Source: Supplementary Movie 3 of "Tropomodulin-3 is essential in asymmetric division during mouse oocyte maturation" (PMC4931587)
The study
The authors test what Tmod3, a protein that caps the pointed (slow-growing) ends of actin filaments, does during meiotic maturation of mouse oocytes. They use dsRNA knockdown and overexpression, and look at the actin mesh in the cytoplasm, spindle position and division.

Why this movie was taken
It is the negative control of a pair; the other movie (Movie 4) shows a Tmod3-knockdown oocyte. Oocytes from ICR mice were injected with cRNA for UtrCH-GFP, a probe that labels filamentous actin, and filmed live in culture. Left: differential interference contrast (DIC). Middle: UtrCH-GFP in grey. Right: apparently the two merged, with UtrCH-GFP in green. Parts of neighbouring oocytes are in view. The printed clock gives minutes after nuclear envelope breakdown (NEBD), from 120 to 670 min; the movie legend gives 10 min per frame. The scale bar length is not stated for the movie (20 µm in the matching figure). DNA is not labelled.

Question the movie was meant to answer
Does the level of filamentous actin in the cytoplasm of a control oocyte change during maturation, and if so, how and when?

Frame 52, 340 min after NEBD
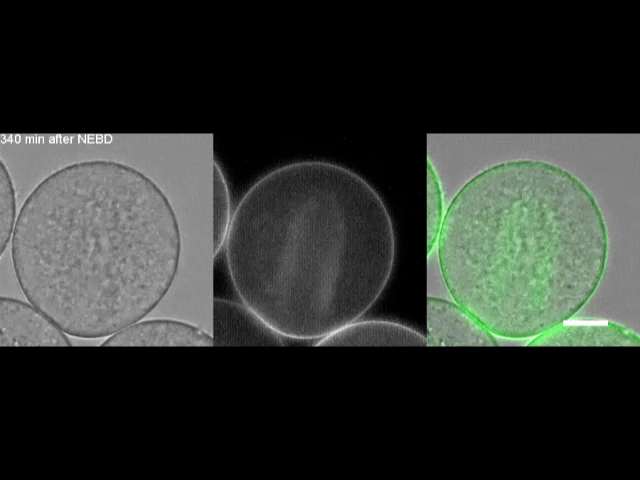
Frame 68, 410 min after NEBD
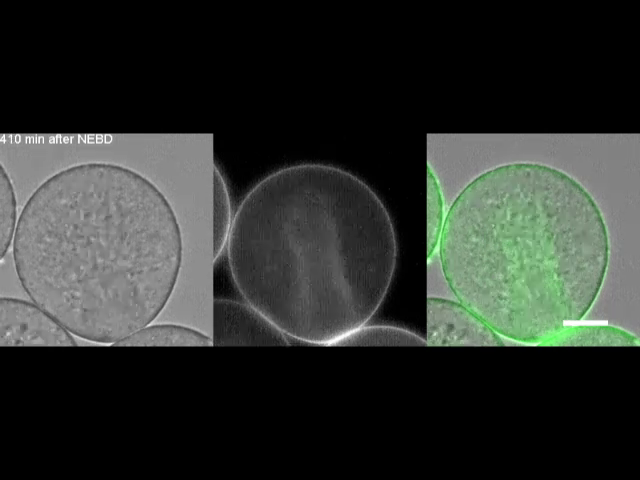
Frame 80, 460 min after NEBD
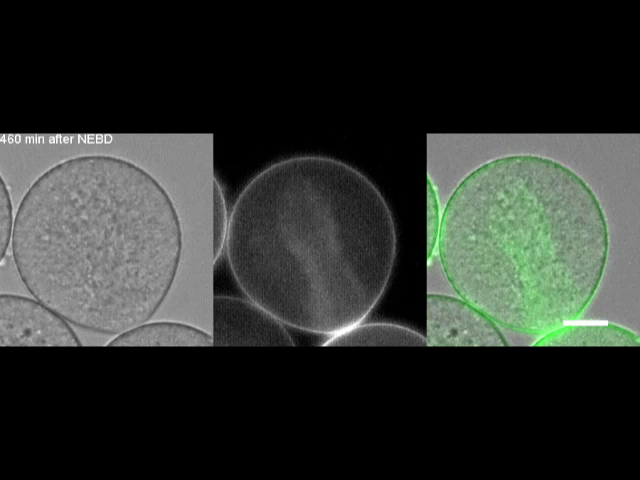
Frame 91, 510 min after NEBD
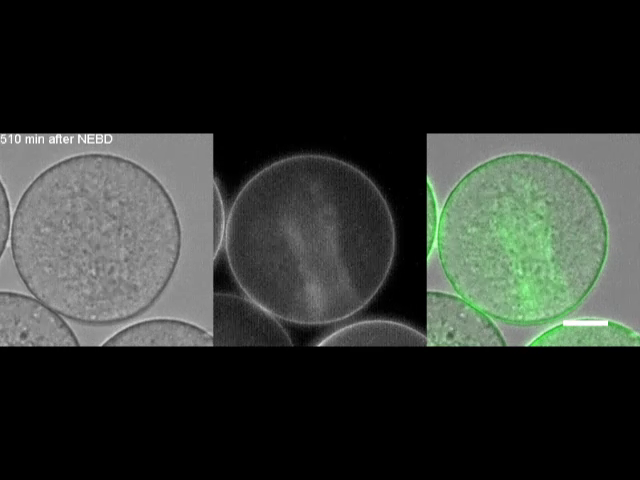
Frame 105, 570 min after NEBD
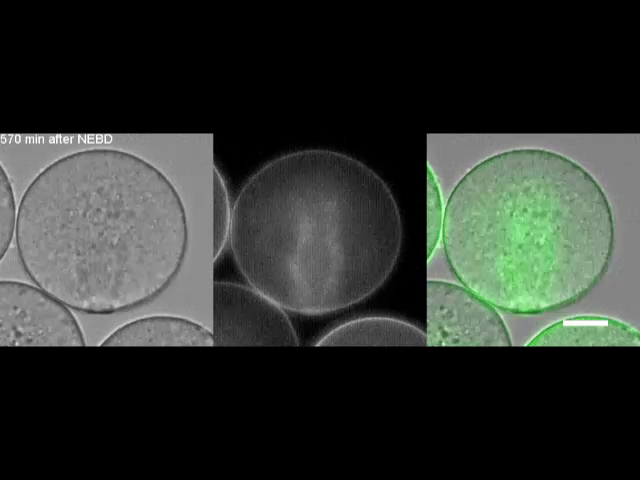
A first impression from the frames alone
F-actin-rich corridor is much longer than the spindle likely to lie in it and has two differently shaped parts. Frames: the flanks lengthen until they cross most of the oocyte. From about 430-460 min they form a narrower cortical part and a wider, rounded deep part joined at a waist or bend, and this shape persists until about 550 min. Inference: the corridor is probably longer than a meiosis I spindle, although no tubulin is labelled. The deep part may be a wake of organelles and actin left by the moving spindle, or an actin-lined track laid along the path. Probe crowded among mitochondria and ER is the main alternative. The background speaks only of a cytoplasmic mesh, not a bounded corridor.

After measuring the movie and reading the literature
Actin sleeve longer than the egg's dividing spindle
In the one control mouse egg filmed, a bright actin-probe zone with brighter edges grows to about 46-60 micrometres, longer than a published division spindle, and takes on a narrower outer and a wider inner part; where the spindle lay inside it was not seen.

What cannot be tested comes first. This is one control oocyte (1 of 1 filmed), with no tubulin, DNA, organelle or live GFP-alone channel and no described optical sectioning. Where the spindle lay, and why the bright zone has its shape, are therefore inference.

A meiosis I spindle in a mouse oocyte is wrapped in F-actin and travels from the centre to the cortex. The question was whether the bright paired flanks here are just that wrapping, or something longer.

The observation holds. In an oocyte about 76 um wide, the zone reaches about 58-66 um by a low threshold in frames 48-84 and about 46-55 um by a stricter one; its deep end is often below half maximum. From 320 to about 440 min it has flanks 15-21 um apart with a dimmer lane between. From about 430 min it has a narrower part toward the cortex (18-23 um) and a wider deep part (24-28 um), for about a dozen time points. Repeated frames add no evidence.

A published spindle measures 31 by 16 um. The flank spacing suits it; the length is about 1.5-2 times greater. At 570 min a lens-shaped hollow lies in the cortical part and the polar body emerges there. A deep cloud remains afterwards. The simplest reading, about 65% likely, is a spindle cage plus an actin-rich rear zone. A phalloidin-stained control supports it: a striated spindle-like area near the cortex with a cloud inward of it. GFP alone is nearly uniform in one confocal image. The knockdown oocyte (1 of 1) shows a central cloud and no corridor.

Several results go against it. At 480-490 min the cortical part has no central dip; the remaining dip is deeper, so the spindle may then still have been deeper and the waist may not be its rear pole. The long hollow at 340-440 min is not what a filled wake predicts. Only one of four fixed control images shows a rear cloud, and none shows a long hollow lane. A guiding lane, a long or tilted spindle, and organelle crowding stay open.

The source paper shows the structure in Fig. 3A but describes only rising fluorescence. The nearest paper opened, PMC6959240, describes perispindle actin and a trailing-end bias. What is left as new is the length, long hollow and waist in one oocyte; key early papers were not found in the search. One tubulin-labelled movie would decide it.

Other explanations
1. Probe or cytosol crowded among ER and mitochondria, not F-actin, as sole cause: about 12%. For: both organelles surround the spindle (a check, abstract). Against: GFP alone in Fig. 5D is nearly uniform, slightly brighter centrally, with no flanks (one confocal image, earlier stage); phalloidin shows a rear cloud in 1 of 4 control images. Live GFP-alone test: not available.
2. Actin-lined lane laid along or ahead of the path: about 12%. For: flanks reach the lower cortex by about 370-400 min, before division at about 570-580 min, and the lane is hollow over most of its length. Against: the cage may simply have arrived; spindle position unknown.
3. A long or tilting spindle, or spindle movement blurred in depth, filling most of the lane: about 8%. At the lower length estimate (46 um) it needs about 1.5 times normal length. Not excluded without tubulin.
4. Optics or file: no optical sectioning is described for the time-lapse, so blur and a tilted cage can change length, hollow and waist; about 3% as the whole cause, since a bounded zone grows and turns over hours. Noise and compression are not enough.

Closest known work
Nearest opened: PMC6959240 (passages): phalloidin F-actin enriched around the meiosis I spindle, FMN2 on ER-like vesicles with mitochondria outside; model and optogenetics put extra nucleation at the trailing end. Same: perispindle actin and a rear bias. Left as new: only the length (about 1.5-2 spindle lengths), the long hollow and the waist, in one oocyte.
PMC8077531 (opened, passages): F-actin cage around the spindle in live GFP-UtrCH oocytes, with spindle sizes. Differs: cage described as surrounding the spindle, no long rear part in the passages read.
PMC6168559 (opened, passages): UtrCH level rises around anaphase onset with late spindle movement; level, not shape.
PMC3128265 (opened, passages): Spire/FMN2 network for spindle movement; no corridor in passages read.
PMC4383420 (opened, passages): actin mesh level only.
PMC3637269 and PMC11095938 (not opened, abstracts in search results): ER ring around the spindle during migration; FMNL2 at the spindle periphery.

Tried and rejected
Otsu segmentation suffers from left-right uneven background; kept only as a lower length estimate. DIC texture maps did not locate the spindle. The knockdown profile output was cut off after its first lines: at frame 68 it shows single peaks with little dip (0-0.12) at 22-46 um and one dip (0.49) at 14 um in weak signal, so that comparison is mainly visual. Failed bands left out of the control profiles are listed under observation. Movie 1 is cortex only; Movie 5 has no actin channel.

